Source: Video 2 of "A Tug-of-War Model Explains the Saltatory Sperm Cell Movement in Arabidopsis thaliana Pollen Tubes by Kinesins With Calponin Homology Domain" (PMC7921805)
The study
The authors germinate Arabidopsis thaliana pollen in vitro, film and track the two sperm cells inside the growing pollen tubes, and compare their motion with in vitro motor-protein assays and a computer model, to ask how sperm cells are transported.

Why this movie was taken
It is part of the basic description of sperm cell transport in pollen tubes. The pollen comes from a histone 2B marker line (H2B-mTurquoise); the histone is highly expressed in sperm cells, so the sperm cells appear cyan. Grey is presumably the bright-field image of the pollen grain and its tube. Pollen lay between a gel cushion of germination medium and a slide, and was imaged after 2 h at room temperature in darkness on an inverted epifluorescence microscope. No drug or mutant treatment is mentioned. Single panel. The printed clock runs from 00:28:40 to 00:48:40 h over 121 frames, so about 10 s per frame. Scale bar 30 µm.

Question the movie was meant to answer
How are the two sperm cells arranged relative to each other and to the tube over time?

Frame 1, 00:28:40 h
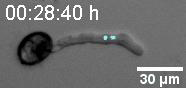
The pollen grain has germinated and its vegetative cell has sent out a tube about 60 µm long, carrying two sperm cells as passengers. Flowering-plant sperm have lost their flagella and must be delivered by the tube, which lengthens at its tip as secretory vesicles add membrane and wall material. In other work, actin filaments and myosins drive streaming of organelles along the shank, while microtubules and kinesins help coordinate the directional movement of the sperm and vegetative nucleus (PMC11211427). The two sperm are siblings from one division and are known to stay linked, usually with one tethered to the vegetative nucleus as a "male germ unit".

H2B-mTurquoise marks sperm chromatin, so each bright spot is a nucleus rather than a whole cell, and the connections and the vegetative nucleus cannot be made out. Here both sperm have left the grain and lie in single file along the tube axis, their nuclei about 5 µm apart, with the leading one some 20 µm behind the tip. Just ahead of them the tube bends, so its growth direction changed earlier. The movie can now test whether the pair keeps its spacing, order and alignment, and whether it follows the tip steadily or moves independently of it; one frame cannot show motion.

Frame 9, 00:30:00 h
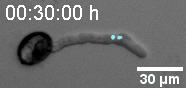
Both sperm moved toward the tip together, so the vegetative cell is carrying them as a linked unit. In 80 s the trailing nucleus advanced about 5 µm and the leading one about 4 µm, bringing the leader to the start of the bend. Order and single file held, while the spacing shrank slowly from about 5 to 4.2 µm, an early sign that the link is not rigid. The tip extended only about 2.5–3 µm, so the pair gained nearly 2 µm on it. The sperm are therefore not simply held at a fixed distance behind the tip.

Their advance was uneven: a steady run of about 2.7 µm until 00:29:20, at roughly 0.07 µm/s, then slower progress, then a step of more than 1 µm just before 00:30:00. That would fit intermittent pulling by motors or drag from streaming cytoplasm, but the movie labels neither.

Inside the grain, dense contents shifted toward the tube side and a clearer region spread behind them. The vegetative cytoplasm is clearly mobile, and this may reflect vacuole enlargement as cytoplasm moves into the tube.

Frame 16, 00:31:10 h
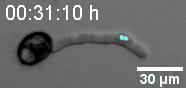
The sperm pair kept advancing after the tube had almost stopped, so the vegetative cell's internal transport can carry sperm without matching tip growth. Over 70 s the trailing nucleus moved about 5.5 µm and the leading one about 4 µm, while the tip gained less than about 0.5 µm. The fastest step came between 00:30:20 and 00:30:40.

The trailing sperm went on closing on its sibling, now faster, cutting nuclear spacing from about 4.2 to 2.7 µm, with order unchanged. Any connection is therefore probably flexible, or the cells deform. The leader may be slowed by the bend it is entering, or the two may feel different motor or streaming forces. Tilt in depth could exaggerate the closing, but not the forward movement of both.

In the grain, a dense strand came to divide the clear regions, probably cytoplasm between vacuoles, so the contents are rearranging rather than simply draining into the tube.

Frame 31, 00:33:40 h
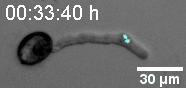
The vegetative cell's forward transport of the sperm stalled at the bend and briefly reversed, and the siblings turned about each other there. By 00:31:50 the pair had slipped back about 1.5–2 µm toward the grain. At 00:32:00 its axis stood steeply across the tube, at 00:32:10 it slanted the opposite way, and by 00:32:20 the nuclei lay along the tube again, about 3 µm apart, widening to nearly 4 µm. Read as one continuous turn, this is a half rotation in which the siblings exchange leader and follower. With identical labels and 10 s between images, a turn followed by a turn back cannot be ruled out, but it would need two changes of direction. The pair advanced mainly between 00:32:50 and 00:33:20 and then nearly stopped, for a net gain of roughly 2 µm; the tip gained only about 1 µm.

The siblings stayed together through this turning, which supports a flexible connection. They now sit obliquely in the bend, steeper than the tube axis. Opposing motors or local streaming and eddies could produce such back-and-forth motion and spin the pair.

In the grain, the strand dividing the clear regions shifted and was lost from view, suggesting continued cytoplasmic flow, although a focus change at 00:33:40 may contribute.

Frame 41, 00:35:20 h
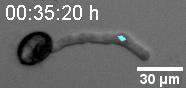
The vegetative cell carried the sperm back toward the grain while its own tip kept growing slowly, so sperm transport and tip growth can run in opposite directions. The pair held its place until about 00:34:10 and edged forward roughly 1 µm by 00:34:30. It then retreated about 4 µm by 00:35:20, with the fastest step between 00:35:00 and 00:35:10, while the tip gained only about 1 µm. This reversal is larger than the earlier one.

The siblings withdrew together, and their H2B signals merged into a rod about one nucleus wide and two long, which swung close to the tube axis. The nuclei have probably drawn together until they touch or partly overlap; this does not show fusion. The rod turned in modest steps without flipping over, so a further exchange of places is unlikely here, although the nuclei can no longer be told apart.

The backward speed, up to about 0.15 µm/s, is far below organelle streaming; in other work the vegetative nucleus of the same male germ unit likewise moves about ten times slower than the stream (PMC11211427). Opposing motors or friction on a large cargo could explain that, but neither is labelled. In the grain, the clear region spread along one side of the dense contents, so cytoplasm and vacuoles are still rearranging.

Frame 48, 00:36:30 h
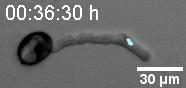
The vegetative cell reversed the sperm pair again, carrying it back through the bend toward a tip that was barely growing. The pair paused until about 00:35:30, moved forward slowly, then advanced fastest between about 00:35:40 and 00:36:10, at roughly 0.1–0.15 µm/s. Its net gain of nearly 6 µm more than recovered the preceding retreat, while the tip gained about 0.5 µm. Forward and backward transport therefore have similar speeds, and the sperm have not lost the ability to progress. Motors alternating in dominance, or shifting local streams, would both fit.

The siblings travelled as one compact unit: their H2B signals stayed merged in a two-nucleus-long rod whose axis turned gradually, so no exchange of places was seen. As the pair rounded the bend, its long axis rotated to lie steeper than the tube axis, probably because drag or pulling acts unevenly on the two cells.

In the grain, the clear region rounded up against the dense contents, consistent with continuing rearrangement of vacuole and cytoplasm.

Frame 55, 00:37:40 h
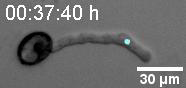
The vegetative cell again failed to hold its forward gain on the sperm. The pair crept just under 1 µm farther by 00:36:40, paused until about 00:37:00, slipped back about 2 µm by 00:37:20, then almost stopped in the bend. The retreat again ran at roughly 0.1 µm/s, while the tip kept extending slowly, by up to about 1 µm, so tip growth did not set its direction or pace.

As they retreated, the siblings' merged H2B signal changed from an elongated to a nearly round spot. The pair has probably turned so that one nucleus lies above the other along the viewing direction; tighter packing is another possibility. If it turned, the pair's axis now lies across the tube, supporting a flexible tether and unequal forces on the two cells, and which sibling will lead on re-emerging cannot be followed. Repeated reversals here suggest that the bend may hinder passage or alter local flow, but this is a guess.

In the grain, the clear region extended around the dense contents, so cytoplasm and vacuole are still moving.

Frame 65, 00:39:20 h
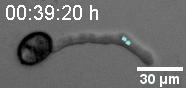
The sperm pair unpacked and realigned while the vegetative cell kept it in the bend, so the siblings can change their arrangement with little net transport. The merged H2B signal lengthened from 00:38:00, swung toward the axis of the tube beyond the bend, and by 00:39:20 had resolved into two nuclei about 3.5 µm apart, still closer than at the start. This shows that the nuclei had not fused, and favours the earlier idea that they overlapped in depth. A flexible link would allow such turning; whether motors or flow drive it remains open, and which sibling first led is unknown.

The pair's centre held until about 00:38:30, slipped back roughly 1 µm by 00:38:50, then recovered part of that. The tip meanwhile gained about 2.5 µm, mostly late, so growth picked up without pulling the sperm along and the gap widened.

In the grain, the dense mass spread out after 00:38:10 and a dark strand again divided clearer regions by 00:38:50, probably cytoplasm reorganizing between vacuoles.

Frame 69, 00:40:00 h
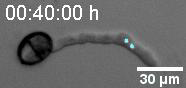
The vegetative cell is moving the sperm forward again while its tip keeps growing, and the siblings are back in single file at about their starting distance. The leading nucleus advanced roughly 3.5 µm and the trailing one about 2 µm, widening their spacing from about 3.5 to 5 µm. Most of the widening came in the first 10–20 s, when the leader moved first; its sibling then followed. This suggests that force acted more strongly on the leader, and that a flexible link, perhaps now extended, helped draw the trailing cell along, although flow carrying both would fit too.

The tip gained at least about 2 µm, so growth and transport are now similar in pace. After the earlier opposed movements, this match need not mean coupling, and the scale bar now begins to hide the apex.

In the grain, the dividing strand thickened, then became a thin, straight band spanning the interior at a steeper angle, probably a cytoplasmic strand remodelling between vacuoles.

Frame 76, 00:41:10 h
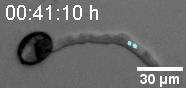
The vegetative cell kept moving the sperm toward the tip, but in steps, and the link between the siblings slackened as the trailing cell caught up. Both nuclei advanced roughly 1.5 µm by 00:40:20 and then nearly stopped. The trailing nucleus edged forward again by 00:40:50 while its sibling barely moved, and both took a small step at the end. Nuclear spacing fell from about 5 to 4 µm, so the link does not keep the pair stretched; elastic recoil or uneven motor or flow forces could explain this. The pair also swung somewhat shallower than the tube axis while remaining in file.

A denser patch became visible about 9 µm ahead of the leader, perhaps gathered organelles or the unlabelled vegetative nucleus. The apex is now behind the scale bar, so tip growth can no longer be compared reliably.

In the grain, the straight strand broke up and dense cytoplasm collected on the tube side beside a clear, probably vacuolar region, showing how short-lived such strands are.

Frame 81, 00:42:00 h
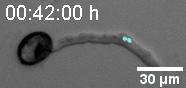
The vegetative cell reversed the sperm again, carrying them back toward the grain and erasing their recent forward gain. After holding almost still until 00:41:20, the pair retreated at a nearly even 0.1–0.15 µm/s until 00:42:00, with a net loss of about 4.5–5 µm. This smooth run contrasts with the preceding stepwise advance and fits sustained dominance of one set of motors or a steady local backflow, though neither is labelled.

The leader moved back slightly farther than its sibling, so nuclear spacing shrank from about 4 to 3.3 µm. The order held, and the pair tilted to follow the bend as it re-entered. The siblings may have been pushed together by flow or uneven force.

The denser patch ahead did not retreat with them: its gap from the leader grew from about 9 to 12 µm by 00:41:40, before it faded. That favours gathered organelles over a tightly tethered vegetative nucleus, though a long, flexible tether remains possible.

In the grain, a small clear pocket closed and the dense cytoplasm drew away from one wall, so its contents keep rearranging.

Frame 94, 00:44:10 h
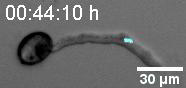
The vegetative cell shuttled the sperm back and forth inside the bend, leaving a net gain of only about 1 µm over 130 s. The previous retreat ran on for about 1 µm until 00:42:20. The pair then moved forward roughly 3.5 µm by 00:43:30, at about 0.05 µm/s, and gave back around 1.5 µm by 00:44:10. These excursions are slower than the preceding retreat and look like a near-balance of opposing motors or weak, shifting local flow. The bend is again where progress stalls, though that does not show it is the cause.

The siblings moved as one compact unit, their nuclei staying about 3 µm apart with no visible swap. By 00:44:10 their H2B signals formed a short rod, tilted less than the tube beyond the bend, so the link lets the pair lag in orientation.

In the grain, strands crossed the clear region at 00:42:20 and several thin ones fanned across it at 00:43:00. By 00:43:30 they were gone, leaving a sharp boundary with the dense cytoplasm; transvacuolar strands probably form and collapse within tens of seconds.

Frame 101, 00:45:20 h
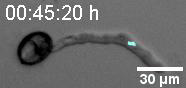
The vegetative cell turned a backward slip of the sperm into an accelerating forward run, the fastest seen recently. The preceding retreat continued for about 1.5 µm, slowing to a halt by 00:44:40. The pair then moved forward about 1.5 µm by 00:45:00, reaching nearly 0.2 µm/s in the last 10 s, for a net gain near 3 µm. Slowing, pausing and accelerating would fit motors shifting in dominance or a strengthening local stream. The tube's apex began to emerge beyond the scale bar from about 00:44:40, so the tip kept growing while the sperm first slipped back and then ran forward.

The siblings stayed close, but their merged H2B rod remained much shallower than the tube beyond the bend, so the pair advances without aligning with its path. A dense round patch in the bend stayed behind as they left, so not everything nearby moves with them.

In the grain, a thick strand re-formed across the clear region by 00:44:40 and then curved. From 00:45:00 a clear, elongated pocket opened in the tube base, probably vacuole extending out of the grain.

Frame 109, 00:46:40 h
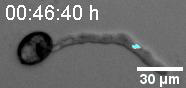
The vegetative cell carried the sperm out of the bend and then parked them while its tip went on growing, so the forward run ended in an abrupt stop, not another retreat. The pair advanced about 3.5 µm by 00:45:50, at roughly 0.1–0.15 µm/s, then stayed within about 0.5 µm of that place for the remaining 50 s. Balanced opposing motors, anchoring to the cytoskeleton, or a local lull in streaming could all hold them there. The apex, visible beyond the scale bar, pushed forward by several µm and continued after the sperm had stopped, so growth did not draw them along.

The siblings remained one compact unit: their H2B signals stayed merged in a rod that neither rounded up nor turned over, so their order probably held, and its long axis stayed much shallower than the tube. Getting through the bend therefore did not require single file aligned with the path, and stopping did not realign them.

In the grain, the thick strand had broken down by 00:45:50 and dense cytoplasm gathered on the tube side. Thin strands kept shifting between clear channels in the tube base, which supports vacuole extending there while cytoplasm stays mobile. Movement of contents near the grain thus continued while the sperm stood still.

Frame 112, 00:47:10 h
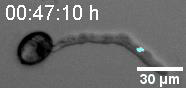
The vegetative cell resumed carrying the sperm toward the tip, so the stop was a pause in transport and not a lasting anchorage. The pair stayed put until 00:46:50, then covered about 3 µm in 20 s at a nearly even 0.15 µm/s, close to its speed in earlier runs. A pause followed by a steady run would fit motors re-engaging or one set gaining dominance, but a revived local stream remains possible. The part of the apex exposed beyond the scale bar did not visibly advance, so the sperm set off just as tip growth had slowed or stopped; pull from growth is an unlikely cause.

The siblings travelled as one compact unit. Their merged H2B rod kept its length of about 5 µm and stayed shallower than the tube, so the pair was neither stretched nor squeezed as it restarted. Even in this straighter stretch, forward transport did not bring them into line.

In the grain, a dense strand spanned the clear region by 00:46:50, then arched and thinned, while the clear channels in the tube base shifted, so cytoplasm between vacuoles keeps remodelling.

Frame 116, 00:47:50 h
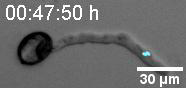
The vegetative cell kept the sperm moving toward the tip without a reversal, extending the run that began after the pause. The pair advanced another 5 µm or so in 40 s, at roughly 0.12 µm/s, slowing briefly between about 00:47:30 and 00:47:40. Together with the preceding 3 µm, this is one of the longest sustained advances so far, and would fit one set of motors keeping the upper hand or a persistent local stream. The exposed edge of the apex stayed where it was, so the sperm closed on a nearly stationary tip, to about 20 µm from it.

The siblings stayed packed together, with H2B signals merged. The rod kept lying obliquely across the tube, roughly 45–50° from its axis, and rocked by only a few degrees, with no turn that would exchange the two. Transport thus runs steadily with the pair held askew, perhaps because pull or drag acts unevenly on the two cells.

A dense patch, perhaps gathered organelles, sharpened in the bend some 19 µm behind them and did not follow. In the grain, the strand across the clear region gave way to dense cytoplasm with a smooth, curved edge, probably the boundary of a coalescing vacuole, and the clear channels in the tube base became harder to distinguish.

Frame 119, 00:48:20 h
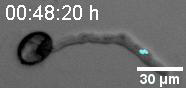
The vegetative cell ended its long forward run and began pulling the sperm back toward the grain, so even a sustained advance beyond the bend is reversible. The pair stood still for about 10 s, slipped back roughly 0.6 µm by 00:48:10, then another 1.7 µm or so by 00:48:20, reaching nearly 0.2 µm/s. This stop, then accelerating retreat, fits opposing motors gaining dominance or a strengthening local backflow. Because it happened in a straight stretch, it weakens the idea that the bend causes the reversals.

The siblings withdrew together. Their merged H2B rod lengthened slightly, to about 6 µm, but stayed shallower than the tube, so changing direction neither separated nor aligned them.

The dense patch in the bend kept its place, so the backward movement was not shared by everything in the tube. In the grain, a thin strand re-formed across the clear region by 00:48:20, probably a cytoplasmic strand between vacuoles, and the tube base cleared of dense contents.

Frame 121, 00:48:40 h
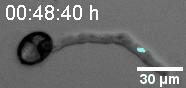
The vegetative cell kept drawing the sperm back toward the grain, but the retreat was already losing speed. The pair lost about 2 µm, moving at roughly 0.14 µm/s for the first 10 s and 0.08 µm/s for the next, as if the backward pull or local stream were weakening; whether another reversal follows is unknown, since the movie ends here.

The siblings stayed together, their merged H2B rod shortening from about 6 to 5.5 µm and tilting slightly toward the tube axis without matching it. Over the whole movie the sperm remained neighbours but shifted between single file, crosswise and compact arrangements. Their link therefore preserves proximity, not a fixed spacing or orientation, and transport works in several arrangements. Motors and flow remain unseparated.

The dense patch in the bend again did not join the retreat. In the grain, the thin strand became indistinct, then a thick dense band split the clear region into two pockets, so cytoplasm between vacuoles is still reorganizing within 10–20 s.

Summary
The pollen vegetative cell grows a tube at its tip and carries two non-motile sperm inside it. At 00:28:40 the sperm lay in single file behind a bend. They advanced until about 00:31:10 even as the tip nearly stopped, then stalled in the bend and turned about each other around 00:32:00. The cell repeatedly reversed them: back about 4 µm by 00:35:20, forward nearly 6 µm by 00:36:30, and back about 4.5–5 µm by 00:42:00. After more shuttling, they left the bend by about 00:45:50, paused while the tip kept growing, ran forward about 8 µm until 00:47:50 while the tip nearly stood still, and were retreating at the end. Runs in both directions mostly reached 0.1–0.2 µm/s, and the net gain was about 22 µm. Throughout, the siblings stayed neighbours while changing spacing and orientation. Opposing motors, shifting local streams, or both could explain this, but neither is labelled. Meanwhile, vacuoles and cytoplasmic strands in the grain kept rearranging.

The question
The movie answers this partly. The two sperm nuclei stay within about 5 µm of each other, but their arrangement is not fixed. They lie in single file along the tube at 00:28:40 and, about 4 µm apart, at 00:41:10. Around 00:32:00 they turn across it, most simply a half rotation that exchanges leader and follower. They form a compact rod at 00:35:20 and a nearly round spot at 00:37:20–00:37:50, when their order is lost. From 00:39:20 the axis turns only gradually, so the order probably holds, and at 00:46:40 and 00:48:40 the merged pair lies oblique to the tube axis. Forward and backward transport occurs in several of these arrangements. Identical labels and 10 s intervals mean the exchange is inferred, not proven. Depth is unresolved, H2B shows neither cell outlines nor the connection, and this is one tube.

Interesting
1. The sperm ignore tip growth over a minute, yet over 20 minutes both advance by about 21–22 µm. Their gap is about 24 µm at the start and end, ranging roughly from 19 to 29 µm. Biased back-and-forth transport might regulate this distance; in other work the vegetative nucleus keeps a roughly constant distance from the tip (PMC7529407). Confidence is moderate to low because this is one tube and the scale bar hides the apex for several minutes in between. Tracking many tubes, with growth slowed or stopped, would test it.

2. Forward and backward runs have similar speeds, and a dense patch in the bend did not join the final retreat. This fits local forces on the sperm better than bulk flow of the whole tube. I am confident of the reversals but unsure of their cause. In other work, removing microtubules or inhibiting kinesin made the vegetative nucleus shuttle faster and farther, while suppressing actomyosin slowed it (PMC11211427). Tracking sperm, organelles and labelled filaments together under such treatments would separate the options.

3. The pair rotates, probably swaps leader, and changes spacing without separating, which suggests a flexible link and uneven forces. I am moderately confident, since tilt in depth affects spacing. Two differently coloured sperm, membrane and vegetative-nucleus markers and fast 3D imaging would test this; cutting the link by laser would show whether it transmits force.

